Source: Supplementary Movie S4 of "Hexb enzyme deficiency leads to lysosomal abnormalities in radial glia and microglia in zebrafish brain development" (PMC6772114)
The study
Hexb is part of the lysosomal enzyme β-hexosaminidase; its loss in humans causes Sandhoff disease, a lysosomal storage disorder of the brain. The authors made zebrafish with a 14 bp frameshift deletion in hexb and examined brain cell types in living larvae.

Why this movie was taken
To follow living microglia, the brain's macrophages, over time with and without Hexb. Larvae are 4 days post-fertilization, anaesthetised and mounted in agarose. Left panel: control; right panel: hexb−/−. The caption does not give the colours; from the paper's methods and its other movies, green should be mpeg1:GFP (microglia) and magenta LysoTracker Red, which labels acidic organelles including lysosomes. The exact brain region is not stated for this movie. White arrows were added by the authors. The printed clock runs from 0 to 48 min over 25 frames, so about 2 min per frame; the last frame has labels but no image. Scale bar 10 µm.

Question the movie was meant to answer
What shape do microglia have and what do they do over time in control and hexb−/− larvae, and do the two differ?

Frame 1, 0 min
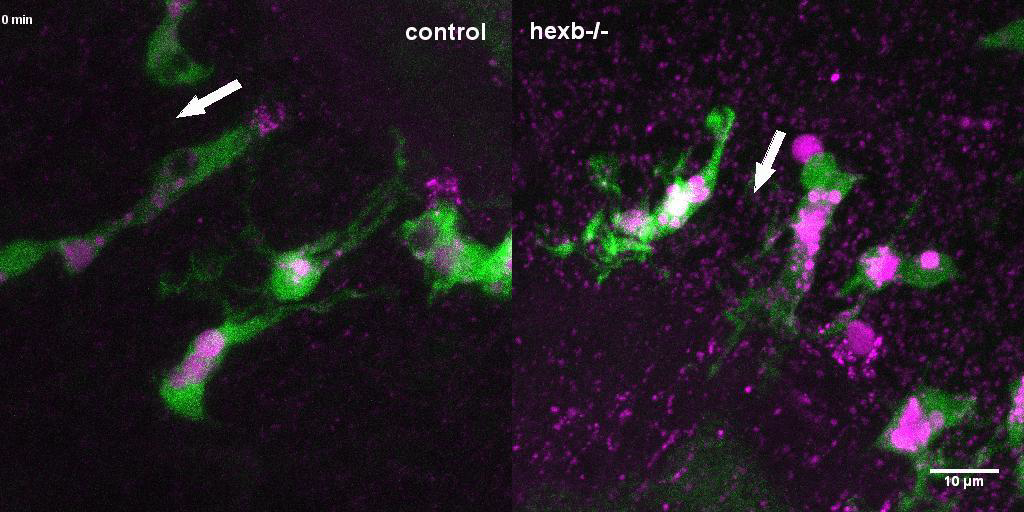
Microglia, the brain's resident macrophages, extend actin-driven processes through the tissue, engulf dying cells and debris, and pass this cargo into acidifying phagosomes that fuse with lysosomes. Hexb is a subunit of the β-hexosaminidase that removes terminal hexosamines from glycolipids such as GM2 ganglioside and from other glycans. Without it, undegraded substrate should build up in lysosomes. The movie asks whether this changes microglial shape and behaviour.

At 4 days, control microglia (presumably mpeg1:GFP) are stretched out, several with long, fine processes. They already carry a few large compartments positive for LysoTracker, plus unstained round vacuoles that are probably phagosomes not yet acidified, so some digestive load is normal at this age. In hexb−/− larvae, cell bodies are crowded with clustered, bright, round acidic vesicles, as expected if lysosomes swell with storage material. Yet these cells still acidify their compartments, and some keep branches. One large acidic sphere abuts a GFP-positive cell body; whether it lies inside that cell is unclear.

Acidic puncta are also denser outside the mutant microglia, about sevenfold at equal displayed brightness but less than twofold relative to each panel's own noise, so dye uptake or display gain may contribute. Elsewhere in this study, most such puncta are reported inside the cell bodies and radial processes of cells marked by scl1a2b:Citrine, which are probably radial glia, so these glia are a likely source. One time point cannot yet reveal motility.

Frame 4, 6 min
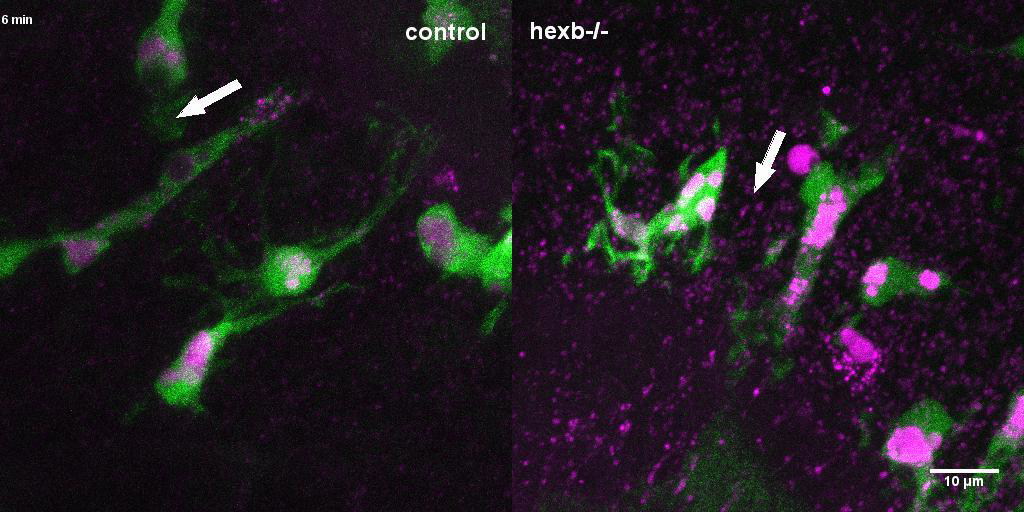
Microglia of both genotypes keep their cell bodies nearly in place while remodelling their processes within minutes, as expected for actin-driven surveillance. In the control, the uppermost cell pushes a faint, blunt protrusion toward the long cell below it, and the central branched cell spreads new fine tips. Digestion advances too: a dim round compartment in the right-edge control cell roughly doubles its LysoTracker signal nearly in place and joins or overlaps its neighbour, while the long cell's dark vacuole starts to gain signal from about 4 min. Gain in place favours acidifying phagosomes over stained compartments moving in.

Hexb loss has not frozen the processes. The leftmost mutant cell's long, hooked process straightens, then disappears by 6 min, leaving a blunt end, while thinner branches appear on its other sides. Retraction is likely, though part may have left the focal plane. Its packed acidic vesicles separate into distinct spheres, and in the neighbouring elongated cell a vesicle group now sits farther down the process, so loaded lysosomes are still mobile, probably along microtubules. A large acidic body below the small two-lobed mutant cell starts to lengthen toward it. The large acidic sphere stays against the elongated cell without visible engulfment.

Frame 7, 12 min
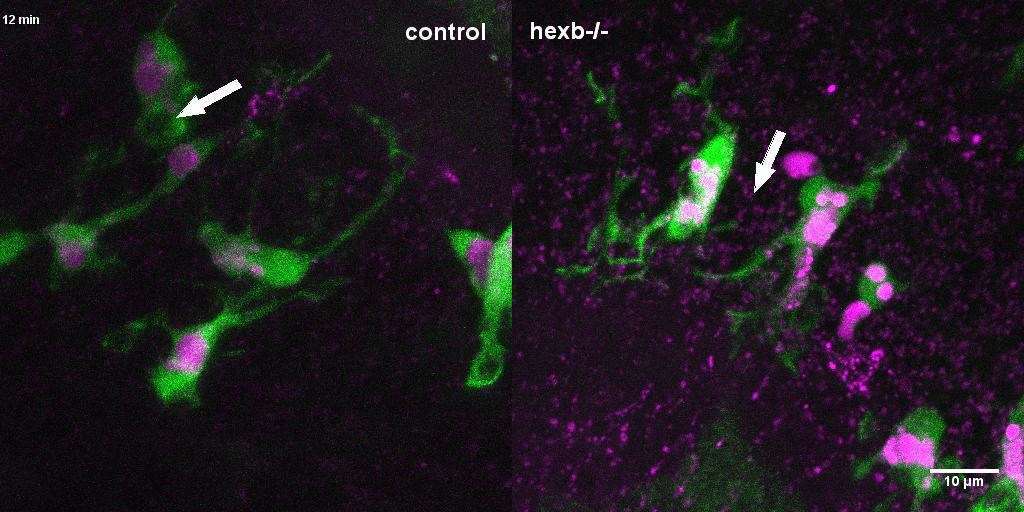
Microglia of both genotypes keep probing, and control cells now form what look like phagocytic cups while older phagosomes acidify. The uppermost control cell's faint protrusion branches, then closes into a ring about 5 µm wide beside the long cell. Similar loops tip processes of the lowest and right-edge control cells. None holds LysoTracker signal, fitting open or newly sealed phagosomes, though loops could also be folded processes. A dark vacuole already inside the uppermost cell's soma gains LysoTracker between 8 and 12 min, and the long cell's vacuole brightens steadily as that cell pulls back its upper arm. Both fill nearly in place, as acidifying phagosomes would.

Hexb-deficient cells still rearrange whole bodies and branches. The leftmost cell's vesicle-bearing side arm thins to fine branches as its body becomes compact, perhaps drawing cytoplasm and lysosomes inward, while a new process grows from its apex. Its elongated neighbour extends a long branch toward it, and acidic vesicles line up single file in its lower process, supporting transport along a cytoskeletal track. The small two-lobed cell contracts, bringing its two acidic compartments together. The large sphere gains a thin GFP-positive rim at 10 min and loses it by 12 min, so it may lie within a very thin microglial process.

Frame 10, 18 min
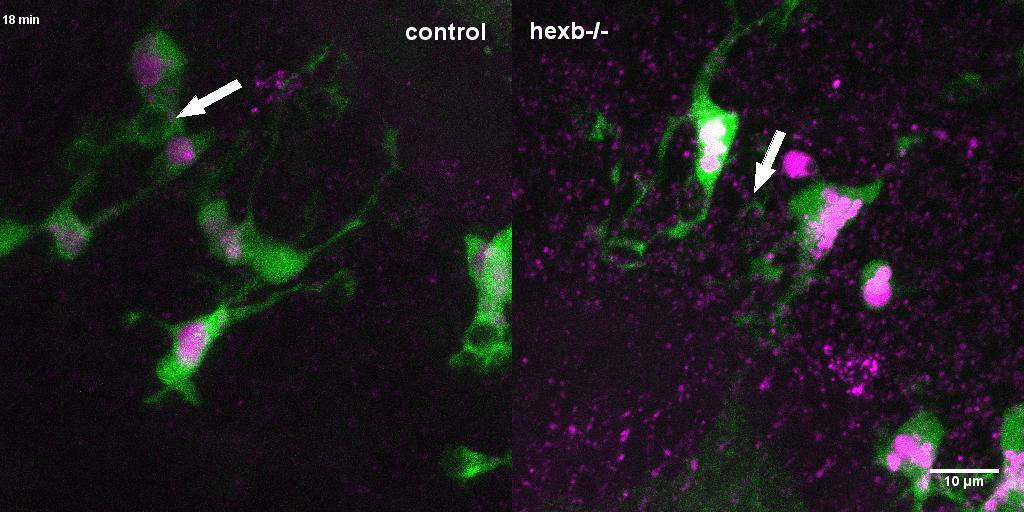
Microglia with overloaded lysosomes can also haul them back. In the hexb−/− elongated cell, the acidic vesicles lining the lower process at 12 min withdraw some 7 µm and pack into the soma by 18 min, leaving the process nearly empty. Dynein transport or contraction of the process could do this. The leftmost cell likewise gathers its vesicles into a compact column as its lower end narrows and a thick process extends from its apex. In the small rounded cell, the curved acidic body below it draws in by 14 min, leaving two large abutting compartments that may be fusing. A faint loop appears between the first two cells, possibly a forming cup.

In the control, the uppermost cell's ring blurs with GFP at 16 min and is hollow again by 18 min, still without LysoTracker, so it may not have sealed yet; a new arm reaches toward the left-hand cell. In the right-edge cell, the ring at the process tip gives way by 14 min to a round, unstained compartment some 4 µm nearer the soma, probably the same structure pulled in, with ruffles beyond it. The lowest cell's loop collapses by 16 min without any visible acidic phagosome. In the tectum of younger larvae, some 40% of microglial cups abort (PMC9674339). The central cell moves its acidic compartments out of its brightest region into a new lobe.

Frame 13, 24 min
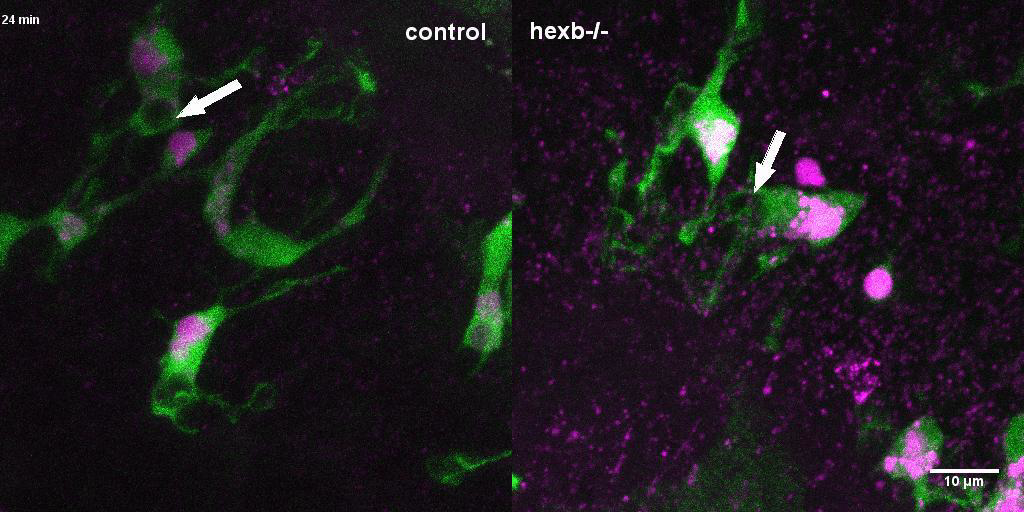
Hexb-deficient microglia can still polarise and build phagocytic cups. The elongated mutant cell spreads vesicle-poor cytoplasm some 6 µm toward its left-hand neighbour and raises a thin ring, about 5 µm across, at this front by 22 min. Two minutes later only arched processes are distinct there, so uptake is unproven. Its acidic vesicles stay mostly packed at the rear, probably because actin-rich protrusions exclude large organelles. In the small rounded cell, the two abutting LysoTracker compartments become one smooth sphere by 20 to 22 min, supporting lysosome or phagosome fusion, though rotation could hide a second lobe. The GFP around that sphere fades at the same time.

In the control, the uppermost cell's ring persists at similar size without LysoTracker, perhaps a cup or phagosome not yet acidified. The right-edge cell's unstained compartment starts to fill with LysoTracker from about 20 min and is clearly positive by 24 min as the ruffles below retract, which supports a sealed, acidifying phagosome. The central branched cell sends its acidic compartments into a thickening upward arm behind exploratory loops, while the lowest cell, after its earlier loop collapsed, forms new ones.

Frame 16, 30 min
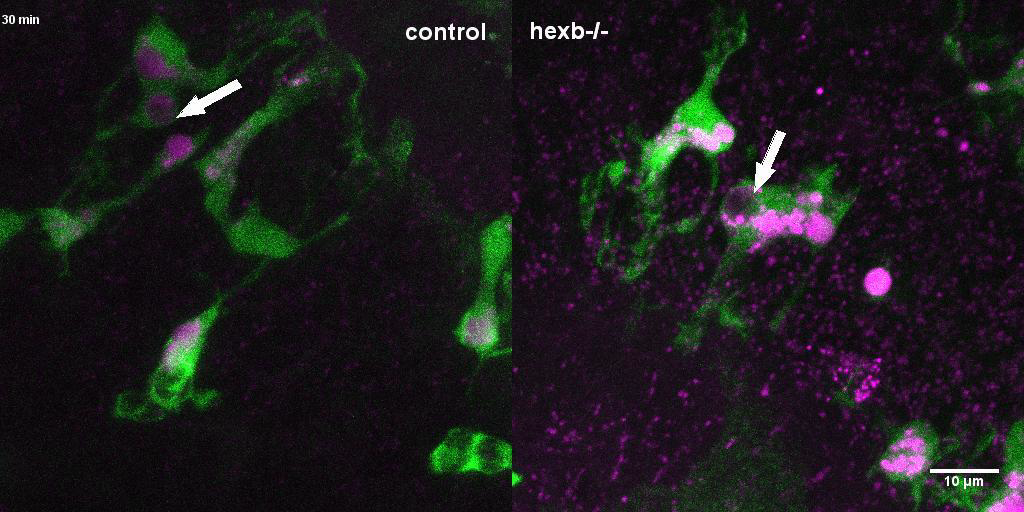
Phagosome maturation now advances in both genotypes. In the uppermost control cell, the hollow ring fills with LysoTracker from about 26 to 28 min and clearly by 30 min, supporting a sealed phagosome acidifying, probably as V-ATPase pumps protons and lysosomes fuse. The right-edge cell's compartment reaches full signal by 26 min, about 6 min after it began to fill, and then stays bright. The lowest control cell encloses an unstained round compartment by 26 min, still dark at 30 min beneath fresh ruffles.

The Hexb-deficient elongated cell rebuilds a rounded compartment at its front by 26 min, and this turns weakly LysoTracker-positive by 30 min. Meanwhile its acidic vesicles spread forward from the rear and gather along the compartment's edge, probably to dock and fuse. Uptake and early acidification therefore appear to persist without Hexb; substrate breakdown is not tested here.

The large sphere above this cell draws out a point toward its vesicle cluster and joins it between 26 and 28 min, so it was either engulfed or, as its brief GFP rim suggested, already held in a thin process. The leftmost mutant cell moves vesicles back into its side arm.

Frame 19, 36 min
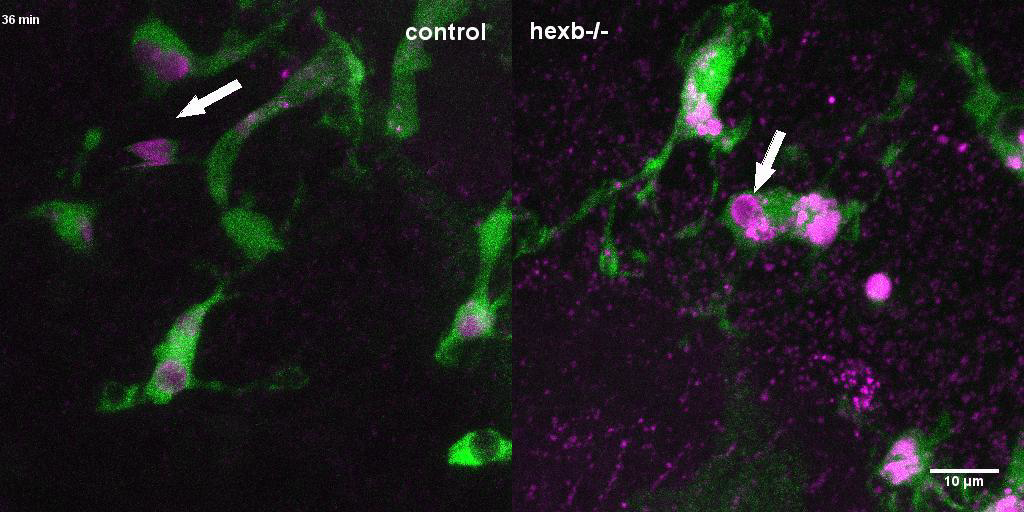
Microglia of both genotypes now carry new phagosomes deeper into digestion. The uppermost control cell draws its acidifying phagosome some 4 µm toward the soma by 32 min, and from 34 min this presses against the older LysoTracker compartment. By 36 min the phagosome is strongly stained, but the two remain distinct lobes with a bright spot near their junction, so they are in contact, perhaps docked, rather than visibly fused. The lowest control cell's enclosed, unstained compartment fills with LysoTracker where it lies between 32 and 36 min, which favours an acidifying phagosome over a stained one moving in. The same cell forms new loops at its process tips.

In the Hexb-deficient elongated cell, the phagosome gains LysoTracker steadily. The vesicle chain splits into a rear mass and a smaller group against the phagosome, whose edge brightens, consistent with lysosomes docking and fusing. Most of its rise so far took about 8 min, like the uppermost control phagosome and within the 6 to 14 min of other control events, so acidification shows no obvious delay without Hexb, although one mutant event cannot establish a rate.

The leftmost mutant cell shifts its soma several micrometres upward, withdrawing vesicles from its side arm, which thins into a long trailing process.

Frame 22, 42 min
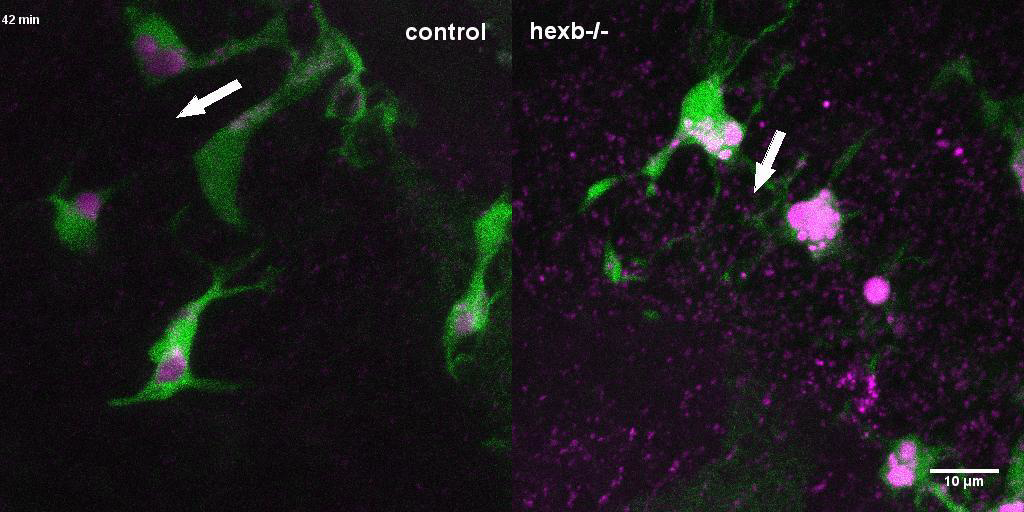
Microglia of both genotypes now haul acidified phagosomes back to the cell body, probably by dynein along microtubules together with retraction of the surrounding process. In zebrafish tectum, most engulfment occurs at branch tips and the phagosome is then carried to the soma (PMC9674339). In the control, the long cell's compartment, acidified since about 12 min and left near the end of a thinning arm, rounds up and reaches the left-hand soma by 40 min, travelling roughly 11 µm. The arm had linked the two earlier, so this is probably one cell retrieving its own phagosome. The uppermost cell's two acidic compartments stay pressed together but distinct.

In the Hexb-deficient elongated cell, the front withdraws about 8 µm with its phagosome. The vesicle groups bridge by 38 min, the phagosome presses into the rear cluster by 40 min, and by 42 min it is nearly as bright as its neighbours, fitting further acidification and lysosome fusion, although overlap contributes. Retrieval therefore persists without Hexb, but ends in an already crowded lysosomal mass. The cell rounds up to about half its former sectioned area, with only thin branches remaining around it; part may have left the focal plane.

The central control cell draws its former body into the broadened arm, while ruffles build a new unstained loop near its upper end.

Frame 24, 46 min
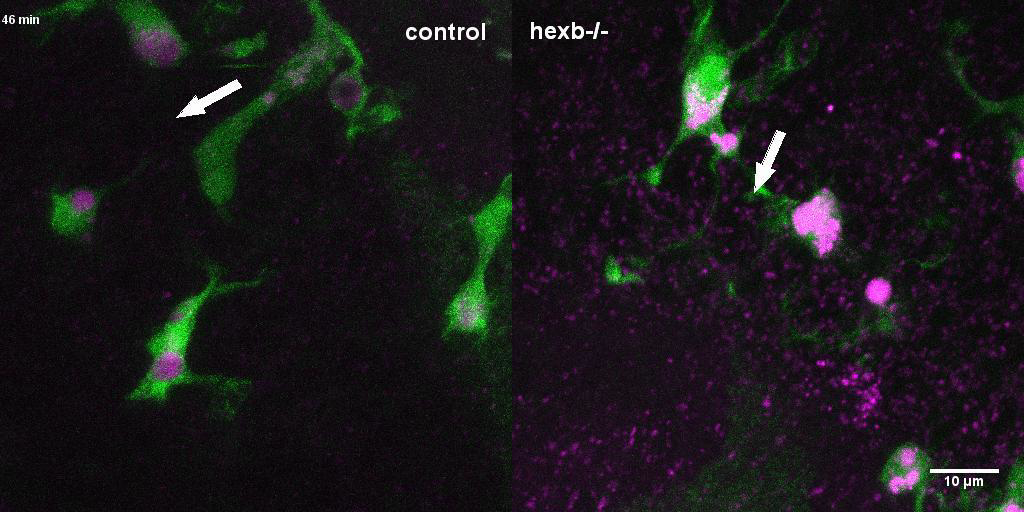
Control microglia continue to acidify newly enclosed cargo. The loop noted near the central cell's upper end at 42 min fills faintly with LysoTracker by 46 min as the surrounding ruffles subside, suggesting a sealed phagosome maturing within about 4 minutes. In the uppermost cell, the two abutting acidic compartments are still lobed at 44 min but form one oval mass about 7 µm long at 46 min. Phagosome-lysosome fusion would do this, but GFP over the mass also rises, so a change of focal plane that overlaps the two is equally possible. The lowest cell shortens one process and spreads another into a ruffled, unstained tip.

Hexb-deficient cells remain protrusive despite their load. The leftmost cell sends a branched, partly looped process from its lower end toward the elongated cell by 44 min. At 46 min a faint, vesicle-poor sheet beside the rounded, formerly elongated cell meets that process, so the bridge between them probably includes both cells, and how far the rounded cell has spread again is uncertain. Its acidic mass stays behind, becoming lobed. The leftmost cell narrows upward with most of its vesicles, leaving a small acidic group at the base of the lower process; cytoskeletal tension or tethering probably separates them.

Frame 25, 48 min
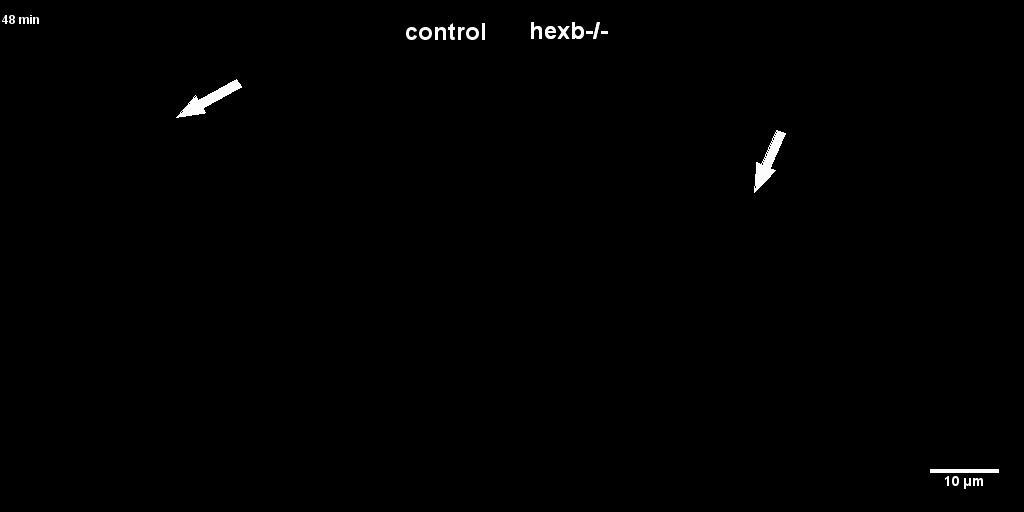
The final time point carries no image, so it says nothing about the microglia, and the loss of signal is not cell death, dye loss or bleaching. The last biological evidence is at 46 min.

Up to then, Hexb-deficient microglia still extended and retracted processes, acidified at least one newly formed compartment and hauled it to the soma, as control cells did. The clearest difference was the load. The formerly elongated mutant cell ended with its soma largely filled by a lobed LysoTracker-positive mass, while control cells mostly held one or two smooth acidic compartments. This fits a block late in digestion, after uptake and acidification, with undegraded substrate probably retained in lysosomes. LysoTracker reports acidity rather than stored glycolipid, however, and a few cells over 46 minutes cannot establish whether speed, uptake rate or branching differs between genotypes.

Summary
Microglia survey the brain with actin-driven processes, engulf cargo, acidify the phagosome and fuse it with lysosomes, where Hexb normally helps to break down glycolipids. From 0 min, hexb−/− somata were crowded with LysoTracker-positive vesicles, while most control cells held a few large compartments. Both genotypes reshaped processes within minutes.

In control cells, several unstained vacuoles or rings filled with LysoTracker (long cell from 4 min, uppermost soma from 8 min, right-edge cell from 20 min, lowest cell from 32 min). The uppermost cell's ring, present from 10–12 min, gained signal from 26–28 min and pressed against an older compartment from 34 min; whether the two fused by 46 min is unclear. The long cell's phagosome was hauled about 11 µm to the soma by 40 min.

In the elongated mutant cell, a vesicle-poor front raised a ring by 22 min and held a rounded compartment by 26 min, which was weakly acidic by 30 min. Vesicles gathered against it, probably to fuse. By 42 min, the compartment had been hauled into the acidic mass and the cell had rounded up. Cargo identity and sealing were inferred.

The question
The movie answers this partly. Control microglia were elongated or branched, with few acidic compartments. Hexb-deficient cells ranged from compact to branched, with somata packed with acidic vesicles (0, 12, 30, 42 min). Brightly acidic compartments filled roughly 40–50% of the sectioned microglial area in the mutant and 10–25% in the control at the same displayed brightness, so gain may contribute. Both extended and retracted processes, formed rings resembling phagocytic cups, acidified new compartments (by 30 min in both) and retrieved them (36–42 min). The clear difference is acidic load, not a loss of these behaviours. This is compatible with a late digestive block, but LysoTracker does not measure substrate or Hexb activity. Too few cells, apparently one field per genotype, prevent comparison of speed, branching or uptake rate. The 48 min frame has no image.

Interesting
First, the lag before acidification varied in control cells: about 16 min after the uppermost ring appeared, but about 4 min for the central cell's loop (42–46 min). Once filling began, most of the rise took 6 to 14 min in controls and about 8 min in the one mutant event, so sealing or cargo, rather than acid pumping, may set the lag. Confidence is moderate; image actin, PI(3)P and a pH sensor together in 3D.

Second, acidic puncta were denser outside mutant microglia throughout. Radial glia are a likely source: another movie of this study reports most such puncta inside scl1a2b:Citrine-positive cells and their radial processes. In mouse brain, Hexb is expressed almost only by microglia, which secrete the enzyme for uptake into neuronal lysosomes (PMC12391554), so loss of a microglial supply could spread the defect, if fish are similar. The density difference is clear in these panels, its size and cause uncertain. Test with glial markers, matched dye and gain across siblings, and microglia-specific hexb rescue.

Third, the small rounded mutant cell drew in a separate acidic body by 14 min, its compartments became one sphere by 20–22 min, and little GFP surrounded it afterwards. The cell may be stretched thin by its contents or dying, or its cytoplasm may have left the focal plane. The elongated cell's nearly bare sphere, which showed a GFP rim only at 10 min and later joined the vesicle cluster, suggests that very thin processes can hold such spheres. Confidence is low; use z-stacks with a membrane marker and a death reporter.

